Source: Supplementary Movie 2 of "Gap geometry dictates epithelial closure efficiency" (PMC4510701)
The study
The authors grow a confluent sheet of MDCK (dog kidney epithelial) cells around a microfabricated PDMS stencil on fibronectin-coated glass. Lifting the stencil leaves a cell-free gap of chosen shape without damaging cells. They study two ways an edge can move: cells crawling with lamellipodia, and contraction of an actomyosin cable along the edge (purse-string).

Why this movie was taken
It shows one example gap live, with the cell edge and actin visible together. Left panel: DIC. Right panel: widefield fluorescence of the same field, cells stably expressing GFP-actin (grey; brighter means more GFP-actin). GFP-actin level varies between cells, so brightness cannot be compared quantitatively. The paper calls the edge positively curved where tissue protrudes into the gap, and negatively curved where the tissue edge is concave. No drug is mentioned. The caption gives one image every 30 s; there are 151 frames, with no printed clock or scale bar.

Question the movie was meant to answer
How do the edge and its actin structures behave over time at places of different curvature?

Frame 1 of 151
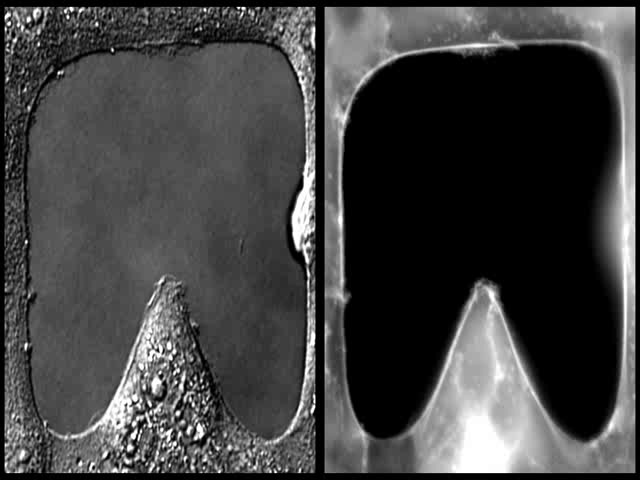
The MDCK sheet is an epithelium whose cells are joined by cadherin junctions coupled to actin, so a cell at a free edge is pulled by its neighbours while gripping fibronectin beneath. Such an edge can advance in two ways. Branched actin polymerising against the membrane can push out a lamellipodium, which then adheres and pulls the cell forward. Alternatively, actomyosin bundles linked from cell to cell can contract as a cable. Tension in a cable pulls toward its centre of curvature: into the gap where the tissue edge is concave, but back into the tissue where it protrudes. One gap containing both curvatures therefore tests which machinery works where.

At the start, the cells border an open gap, with a tapering tongue of tissue projecting between two concave bays. GFP-actin already forms a thin, nearly continuous line along the sides, bays and flanks of the tongue, consistent with a cable, though myosin is not labelled and one frame cannot show tension. At the tongue's tip, the line gives way to a small, ragged actin fringe, probably an early lamellipodium; a similar fringe sits on the far edge, which is almost straight. Inside the tongue, an actin-rich line, probably a cell–cell junction, runs up to the tip, so at least two cells seem to share it. The rounded body on one side wall is probably a loosely attached or dividing cell, and its out-of-focus haze hides the edge actin there.

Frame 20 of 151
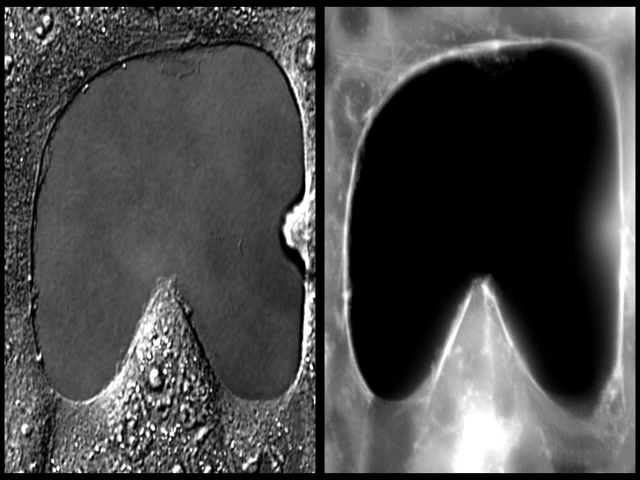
The concave parts of the edge have moved into the gap within about 10 minutes, while the protruding tip has held its place. Both bays flanking the tongue advance, the left one starting sooner, and the far-left corner rounds into a broad arc that keeps a smooth actin line. This fits tension in a contractile cable, which pulls hardest where the edge bends most. Crawling may help too: the left bay briefly shows a thin, flat margin early on, and its edge moves ahead of the flank's actin bundle, which now runs back into the tissue.

At the tip, the actin fringe keeps changing shape without net gain, so its protrusions are probably being retracted or balanced by backward pull from the flank bundles. The left flank's bundle has straightened and brightened, suggesting tension or actin recruitment. Along the nearly straight far edge, a faint lamellipodium spreads beyond an actin line that stays put, so the two structures can coexist there.

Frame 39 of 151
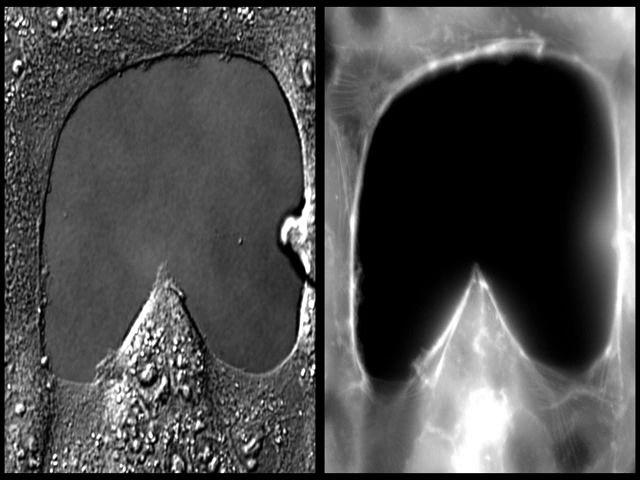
The concave bays keep closing, and actin bundles are being left behind as the edge advances. The right bay is slow at first, then moves faster, overtaking the left bay. Its thin margin lies ahead of curved actin strands, and parallel fibres aimed at the edge are now visible in the cells behind. These may be stress fibres pulling on fibronectin, so bay advance probably combines cable tension with crawling; the movie cannot separate them.

On the tongue's left flank, near the bay, a small ruffle emerges and persists. The flank bundle then appears as two diverging strands, one at the new edge and one inside the cell. Probably protrusion carried the edge outward and actin rebuilt along it, though the original bundle may simply have split.

The tip's broad fringe narrows into a spike and gains a little ground, so protrusion now slightly outpaces retraction. Ruffles come and go along the far edge, which ends up ahead of a bright actin bundle.

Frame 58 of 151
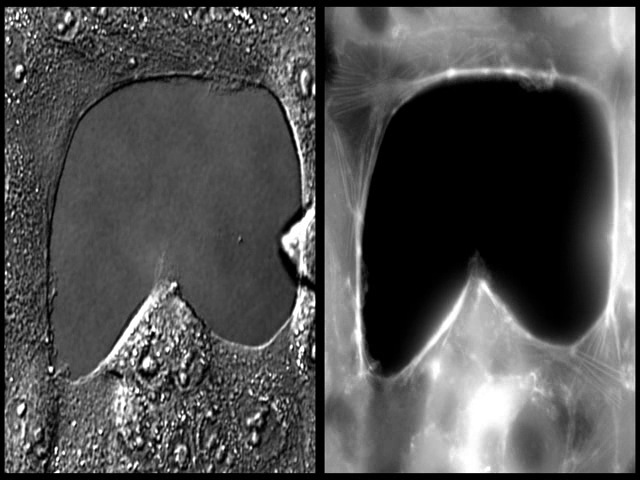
The concave edge keeps closing while the margin of the tongue's tip stays almost where it was, so the tongue becomes shorter relative to its surroundings. The right bay and far edge gain clearly. The left bay narrows mainly from the tongue's side, its deepest point barely moving. There, the flank ruffle gives way to one bright, smooth, concave actin line at the new edge. The inner strand stays behind inside the cell, thinning and ending on a bright actin spot. This favours actin rebuilding along the new edge after protrusion while the old bundle is dismantled in place, perhaps still held at that spot by an adhesion or junction.

At the far-left corner, the edge moves inward as actin fibres fan back into the tissue and several strands converge on a point along the side wall, probably a cell–cell junction. These probably anchor edge tension to neighbours and fibronectin, while the advancing cable sheds older bundles behind it.

At the tip, the fringe broadens, then thins to a spike reaching farther out, but the bundles' meeting point does not follow. The cell behind is moving all the same: the nucleus of the left front cell has crept forward since the start and has closed about a quarter of its distance to the tip. The cell body is therefore advancing toward a margin that is held in place, perhaps by the pull of the flank bundles.

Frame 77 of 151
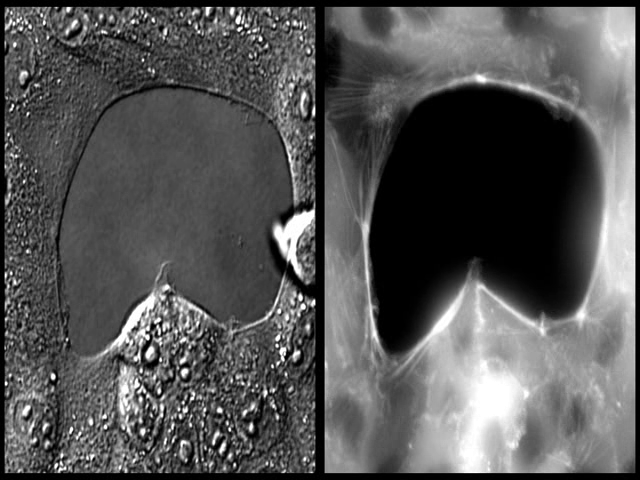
The concave edge is still closing and its cable is becoming more sharply divided into segments, while the tip's margin holds its position. The left bay, which had stalled, now advances clearly. A small ruffle where this bay meets the side wall turns into a tail of actin strands. Strands also trail from the left flank into the tissue behind it, and the bay's new edge is a rounded, weaker margin just ahead of both sets. This is consistent with a moving cable shedding or remodelling older bundles.

In the right bay, the rounded edge becomes straighter segments meeting at bright actin nodes. The right flank's bundle brightens and straightens as one node forms at its base. The nodes are probably cell–cell junctions, where neighbours' bundles join and pull against anchorage in the tissue. The parallel fibres behind this bay fade, so traction there may be falling as cable tension takes over.

Tip protrusions still turn over and end slightly shorter, and the flank bundles meet at the same place as before. The left front cell's nucleus keeps drawing nearer to that point, so the cell body goes on packing forward behind a margin that gains nothing. The junction-like line within the tongue becomes clearer, perhaps because it bears more load. The far edge keeps advancing despite intermittent ruffling.

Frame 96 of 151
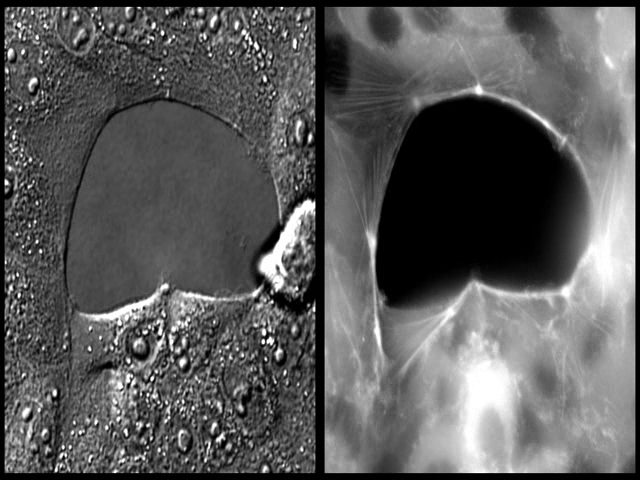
The concave bays have nearly caught up with the tip's margin, which still has not advanced, so the gap loses its inward tongue by the tissue filling in on both sides. Its remaining outline is becoming rounder, as the far-right shoulder and right wall also close strongly. The left bay gains most, faster toward the end. Its new margin lies ahead of the flank and side-wall actin bundles, which now run back into the tissue, with finer strands spanning the sheet between them. That margin carries only weak GFP-actin, so crawling probably contributes here, or a new cable is still thin.

The right bay's mid-edge node lies where the tongue's front cell meets a dimmer neighbour. The node turns into a changing ruffle and its two segments merge into one smooth actin arc, but the boundary between the two cells persists, marked late on by an actin line running back from the edge. This boundary slides toward the corner node, and the dimmer cell's share of the free edge shrinks to less than half. The node therefore probably was a junction, and a shortening cable may be drawing this cell's two neighbours together in front of it. The corner node moves inward too. The far-edge node also persists, with a line running back from it.

The tip's fringe persists, then shrinks to a nub, and the tongue's inner line blurs. Protrusion there has gained no lasting ground.

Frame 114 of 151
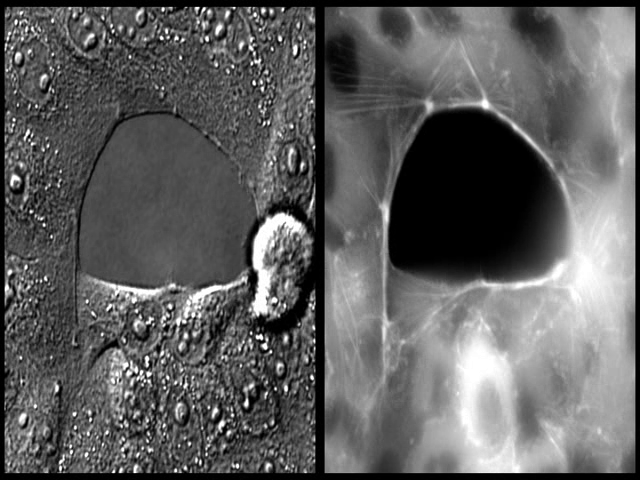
The protruding tongue has now disappeared as a feature of the edge, because the flanking tissue passed its tip rather than because the tip advanced. The left bay moves steadily until its outer corner lies ahead of the tip, leaving a nearly straight margin. That margin still lacks a thick actin line, while the old flank bundle fades and splays inside the sheet. Crawling therefore probably contributed, though a thin cable could also have pulled. Where this margin meets the side wall, the corner climbs and leaves a longer actin-lined seam behind, perhaps a junction zippering closed.

At the tip, a small fringe reappears repeatedly but is almost gone by the end, with no lasting gain.

The far edge moves inward and flattens between two bright nodes, from which actin strands run back and converge in the tissue. This fits junctions carrying cable tension, anchored behind. A ruffle on the far-right shoulder persists, then retracts, leaving a smooth actin edge.

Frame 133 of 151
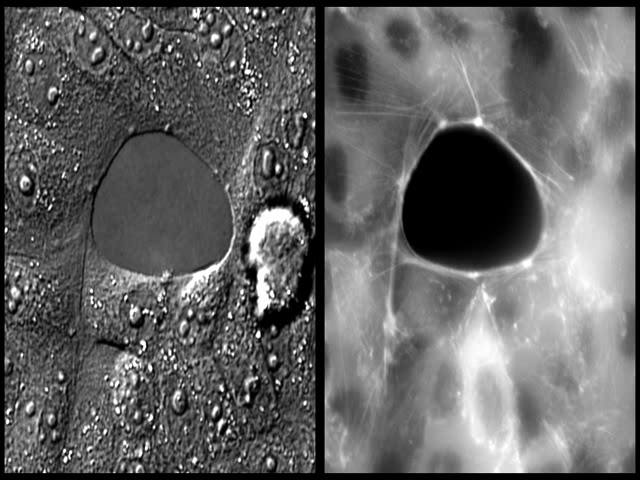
The gap is now ringed by tissue that is concave almost everywhere, and a nearly continuous actin line, probably a closed purse-string, follows it. The left bay's weakly labelled margin gains a distinct line as the old flank bundle fades, so cable apparently rebuilt on an edge that had outrun it.

The former tip loses its fringe first, becoming a bright node in this line, probably a junction. It then holds still for a few minutes and moves inward only in the second half of the interval. This order fits the reversed curvature: once the edge bends the other way, tension there would pull into the gap instead of back into the tissue. The cells behind were already moving forward, so their motion alone does not show the reversal. The strongly labelled cell behind the two front cells extends a pointed front almost up to the node, so the deeper part of the tongue is still following.

The two far-edge nodes move inward and closer together, as expected if the segment between them contracts. Cells behind several sides also shift toward the gap, so the edge is not merely spreading ahead of stationary bodies. The right wall advances most, leaving the rounded body behind, which supports that body being separate from the edge. On the right shoulder, strands splay backward, probably shed cable or anchoring fibres. Crawling beneath the cable remains possible.

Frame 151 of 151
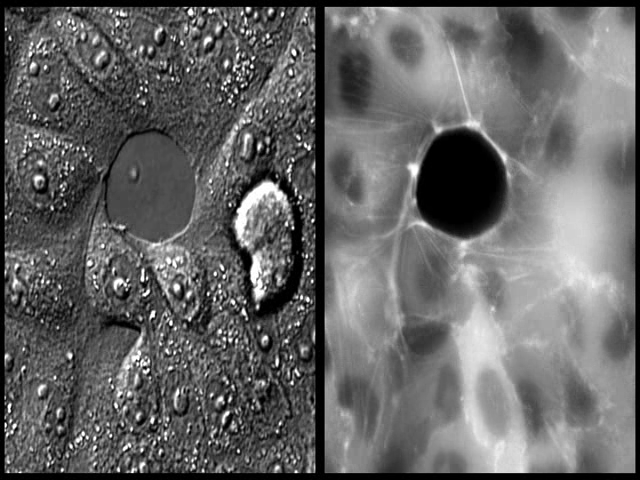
The actin ring is shrinking the gap into a small, nearly circular opening, roughly halving its area in 9 minutes. Its perimeter shortens too, as a closing purse-string requires. The near edge and right wall supply most of the closure, while the far edge almost stops and its two nodes come no closer. Contraction, or resistance to it, is therefore uneven; the long bundle still anchoring one far node may hold that side back.

Along the near edge, the node at the former tip slides toward the left wall as the segment there shortens into a bright arc, while a second node follows to mid-edge, trailing parallel fibres. The former tongue now stretches apart: its left front cell moves forward faster than at any time before, while the nucleus of the strongly labelled cell behind stops and that cell's pointed front blunts. A flat, dim, sharply bounded patch opens between the two, perhaps a cell being drawn thin. The left edge peels away from its long actin seam, again leaving a bundle in the tissue. Hidden crawling may still assist. The gap remains open at the end, so final sealing is not shown.

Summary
MDCK cells keep their junctions at a free edge, so actin bundles can act as a cable along it, while lamellipodia can push from individual cells. At 0 min, the gap has a tissue tongue between two concave bays, already lined with actin. From 0 to 38 min, the bays and far corners close and round off, and the gap loses about half its area. The tongue's tip repeatedly extends and retracts an actin fringe, and the point where its flank bundles meet gains no ground. The cell behind it does move: the left front nucleus advances steadily and more than halves its distance to the tip by 56 min, so it is the margin, not the whole cell, that is held. Edges often move ahead of older bundles, which stay in the tissue and fade or splay, while new actin lines form at the margin. By about 56 min, flanking tissue has passed the tip and the tongue is gone. The fringe disappears by about 59 min, and the former tip starts inward at about 62 min. By 66 min a nearly continuous actin line rings the gap. By 75 min, the gap is almost circular, still open, and under a tenth of its first area. Closure probably combines cable contraction with crawling, with actin nodes, some probably junctions, linking the ring to fibres in the surrounding sheet.

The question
The movie answers this partly. Where tissue protrudes, actin forms an unstable, lamellipodium-like fringe between flank bundles, and the margin makes no lasting advance (frames 1–114). Where the edge is concave, it usually carries a smooth actin line and moves inward (frames 20–77). When the tip's protruding curvature is lost, its fringe disappears first and it advances as part of the ring only afterwards (frames 114–151), the strongest evidence within this movie. The same division, lamellipodia at protruding edges and actin bundles at concave ones, is reported in later work on MDCK gaps [PMC12527913]. That the flank cable restrains the tip is not tested here. In another movie of this study, after laser cuts on both flanks, the tip of a similar tongue crawls forward and roughly halves its distance to the far edge in about an hour. The division is not strict: ruffles also appear on concave and nearly straight edges, and the left bay advances with weak edge actin (frames 96–114). Myosin, tension and traction were not measured, and this is one gap.

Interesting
1. Bundles left behind: the left edge outruns its flank and side-wall bundles, then gains a new line (frames 77–133). Cables may be rebuilt rather than carried along. Shedding is fairly certain, its mechanism is not. In the study's paxillin movie, rows of adhesions along the old edge stay in place for a time after the edge has passed, so shed bundles may remain fixed to the substrate. Photobleached or photoactivated marks on the actin, with labelled myosin, would distinguish new assembly from sliding.

2. A cell losing its free edge: in the right bay, a dimmer cell's exposed margin shrinks as its boundaries with both neighbours draw together, and appears closed by about frame 101 (frames 77–101). The ring may shorten by shedding cells from the edge as well as by contracting each cell's segment. Confidence is moderate; an E-cadherin or membrane marker would settle it.

3. Anchored nodes: the far-edge nodes carry strands running into the tissue, and one keeps a long bundle while that side nearly stops (frames 114–151). The bundle may resist closure; confidence is moderate to low. Cutting it by laser should speed that side if so. E-cadherin and paxillin markers would show whether nodes are junctions or matrix adhesions.

4. A smooth patch behind the near edge: a sharply bounded area, low in GFP-actin and flat in DIC, opens from about frame 142 between the advancing left front cell and cells that have stopped following. A thin cell being stretched there is the likeliest reading; a low-expressing cell or a small tear is not excluded. A membrane dye and confocal sections would decide.

